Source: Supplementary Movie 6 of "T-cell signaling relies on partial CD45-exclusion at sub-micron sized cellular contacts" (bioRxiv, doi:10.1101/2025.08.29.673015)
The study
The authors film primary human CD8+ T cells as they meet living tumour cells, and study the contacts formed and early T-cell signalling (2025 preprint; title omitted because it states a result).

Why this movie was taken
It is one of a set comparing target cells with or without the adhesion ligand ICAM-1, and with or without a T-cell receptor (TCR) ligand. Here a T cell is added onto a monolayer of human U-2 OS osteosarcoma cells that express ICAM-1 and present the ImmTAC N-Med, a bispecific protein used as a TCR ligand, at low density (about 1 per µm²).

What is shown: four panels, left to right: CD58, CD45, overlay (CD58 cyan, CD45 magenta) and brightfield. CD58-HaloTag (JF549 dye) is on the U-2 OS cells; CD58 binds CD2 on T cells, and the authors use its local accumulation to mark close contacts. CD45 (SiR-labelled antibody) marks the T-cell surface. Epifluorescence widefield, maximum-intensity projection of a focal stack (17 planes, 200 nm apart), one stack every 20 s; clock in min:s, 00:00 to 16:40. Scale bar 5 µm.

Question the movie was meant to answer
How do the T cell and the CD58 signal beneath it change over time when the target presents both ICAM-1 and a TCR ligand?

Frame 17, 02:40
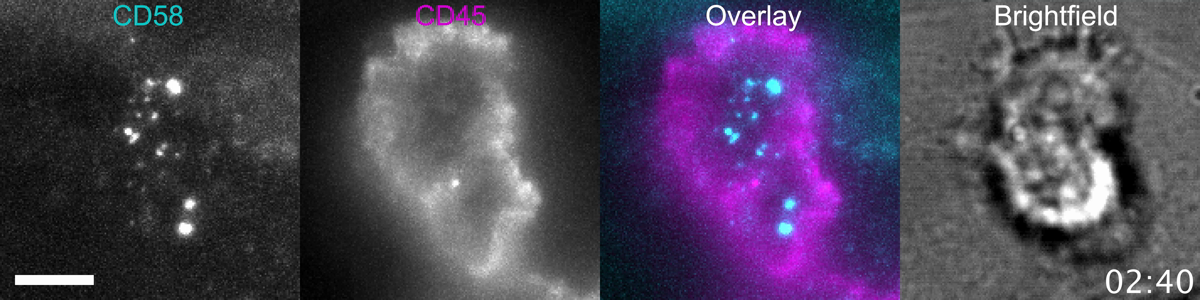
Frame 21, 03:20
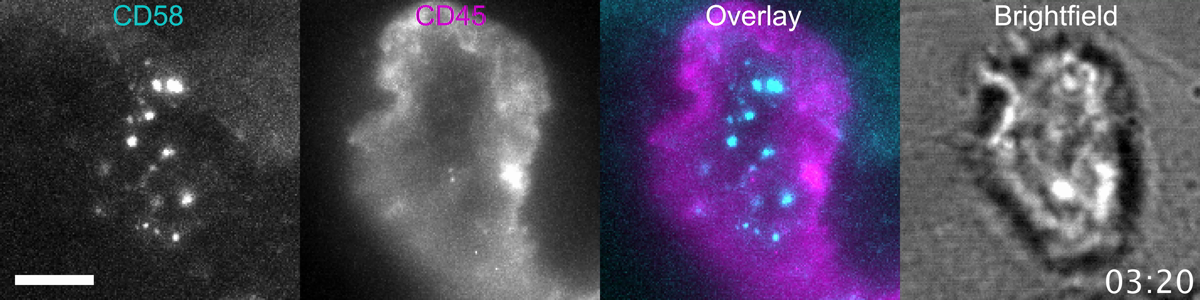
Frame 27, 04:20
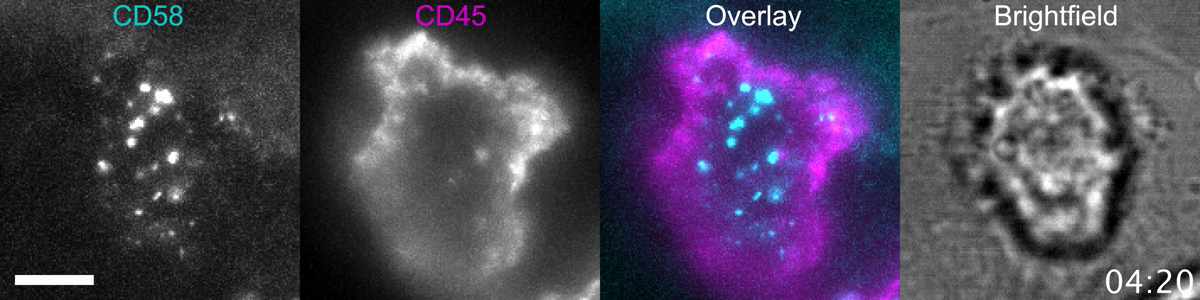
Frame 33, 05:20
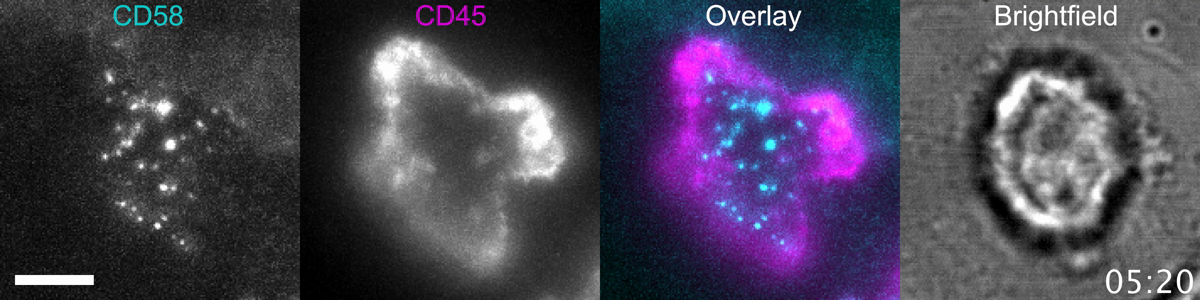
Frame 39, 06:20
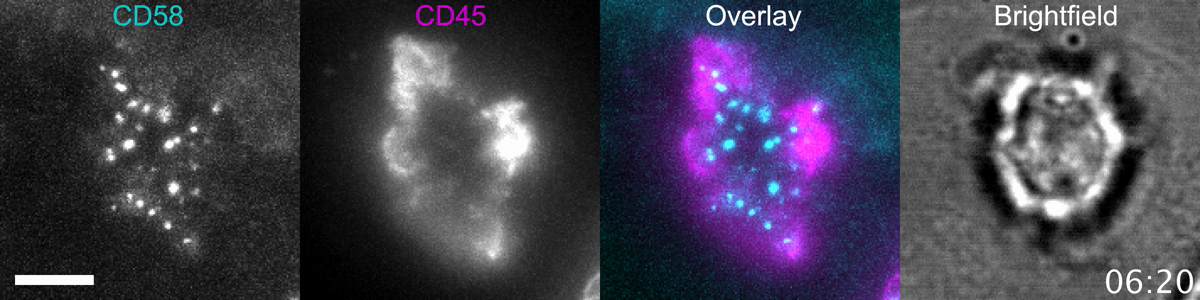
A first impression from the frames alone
CD58 contacts appear to cycle between compact and fragmented states, and fragmented phases coincide with a smooth, round T-cell body. Seen: clusters are few and fused around 02:40. They are many and small around 05:20–06:00, few and round around 07:20–09:00, broken into chains and small puncta around 11:20–12:20, and condensed again around 13:20–14:00. The two clearest fragmented phases (frames 33–38 and 69–75) are also when brightfield shows the smoothest, most complete refractile rim. The compact phases at 07:20–09:00 and 13:40–14:00 coincide with a knobbly or spiked body. The notes describe each change alone but not a repeat every 5–6 min or its link to body shape. Inference: slow cycles of cortical tension or protrusion may alternately gather and release CD2–CD58 bonds. About two cycles in one cell is thin evidence, and focus changes could alter the rim's appearance.

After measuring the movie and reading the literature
T-cell contacts gather once, then partly re-scatter
Under one killer T cell, small adhesion spots first multiply, then gather and merge, and later some small spots reappear; in this one cell the spots are larger when its outline is more ragged, but a regular 5-6 minute cycle and its cause are not shown.

The claim: adhesion spots under this T cell alternate between compact and fragmented every 5-6 minutes, and fragmentation goes with a smooth round body. Tests that would settle the mechanism (tension, myosin, calcium, a second long movie of this condition) cannot be run on the supplied data. The periodicity test that could be run came out against the claim.

What is seen, in 1 cell at 51 time points: spots number about 14 at 2:20-3:00, 30 at 5:00-6:00, 12 at 8:40-10:20, 17 at 11:20-12:40 and 12 at 13:40-15:00. The second bump appears in 13 of 15 segmentation settings and exceeds pixel noise. Widths of isolated spots show no focus trend.

The reader's description of the changes is therefore mostly right, but they are not repeats of one process. The first compact state is early contact: from 2:20 to 5:20 births exceed deaths (54 to 33) while splits and merges balance, although one large cluster disperses. Spots then drift inward, merge and disappear. In the late bump, net births (5) exceed net splits (3), with new peaks mostly at the margin. The array does not expand a second time in window means. Noise with the same memory gives as strong a repeat in 56% of runs.

The body link is mixed. For it: clusters are larger when the outline is rougher (rho 0.68 overall, 0.64 after 8:40) and the rim less complete (-0.65), without detrending. Against it: spot number has no raw relation to roundness (-0.04), coupling almost vanishes frame to frame, and at 13:40-15:00, said to be knobbly, the cell is as round as in the fragmented phase before it (0.91 both). No link was found in 2 of 2 usable long movies of other conditions, one of which barely changes shape. In a short movie of the same condition about 9 of 10 cells gain spots over 4:50 and one rises then falls, fitting early contact formation.

The best account is one sequence of formation, gathering and turnover as the cell spreads, lobes and retracts; the shared cause is inferred. The source paper reports the centripetal gathering and cites this movie; Fig. 3b shows it to 480 s, and Figs. 2, 3 and S7 plot averages without oscillation. The nearest earlier paper describes the same order of stages on bilayers. What remains new is one late re-scatter and a size-outline association in one cell.

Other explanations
1. A real mechanical cycle gathering and releasing bonds (about 8%). For: 2 maxima, size-roughness link, lagged correlation highest with count 20-40 s ahead of rim. Against: AR(1) noise does as well, no second expansion of radius, first compact state is early contact, little frame-to-frame coupling. Mechanism untested.
2. Optical contribution to the rim signal (about 40% for the late rim change; compatible with the main reading). For: rim contrast in S2 varies about 95-118 at constant circularity; late rim change has no roundness change. Against: roughness, less focus-dependent, also follows cluster area; the 7:20-9:20 body is truly lobed.
3. CD58 blur or crowding fusing puncta (about 10%). For: haze at 8:20-10:20, widefield projection. Against: isolated widths have no trend.
4. Bleaching or thresholding as source of the late bump (under 10%). For: gone at two coarse settings. Against: kept with a brightness-scaled threshold.

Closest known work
Nearest: PMC10036606 (opened by passages): T cells on bilayers spread with rising contact number, then the footprint contracts, contacts move centripetally and grow by consolidation. Same: the 2:20-9:00 sequence. Left as new: only the later partial re-scatter and the size-outline association, in 1 cell.
PMC12936205 (opened by passages): about 40% of motile TCR clusters in primary T cells move outward on actin waves. Same: clusters need not stay central. Differs: TCR, bilayer.
PMC7049817 (opened by passages): myosin/WASP tension keeps the synapse symmetric and its decay breaks it. Same: tension and shape. Differs: actin foci, no CD58 clusters in passages read.
PMC7084896 (opened by passages): calcium oscillation at 0.036 Hz, about 28 s, too fast to match.
PMC5775504 (abstract opening only): synapse and kinapse modes.

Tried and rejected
Period: AR(1) null not beaten. Array-radius cycle: not seen in window means. 'Fragmentation' as cause of the first rise: births explain it. Frame-to-frame coupling: mostly absent. The circular-shift check favoured the detrended peak count link (0.73, no shift reached it, maximum 0.70). All correlation p values are uncorrected over several dozen pairs, and the pairing was proposed after seeing this movie with about two events. Limits: compressed display-scaled video with saturated cluster cores; splits, merges and intensities approximate; some early outlines cut the cell; the cluster tracker jumps near 11:40-12:00; S8 boxes are fixed and include background. My earlier draft said the link is strong only after detrending; that holds for count but not for cluster area, now corrected.

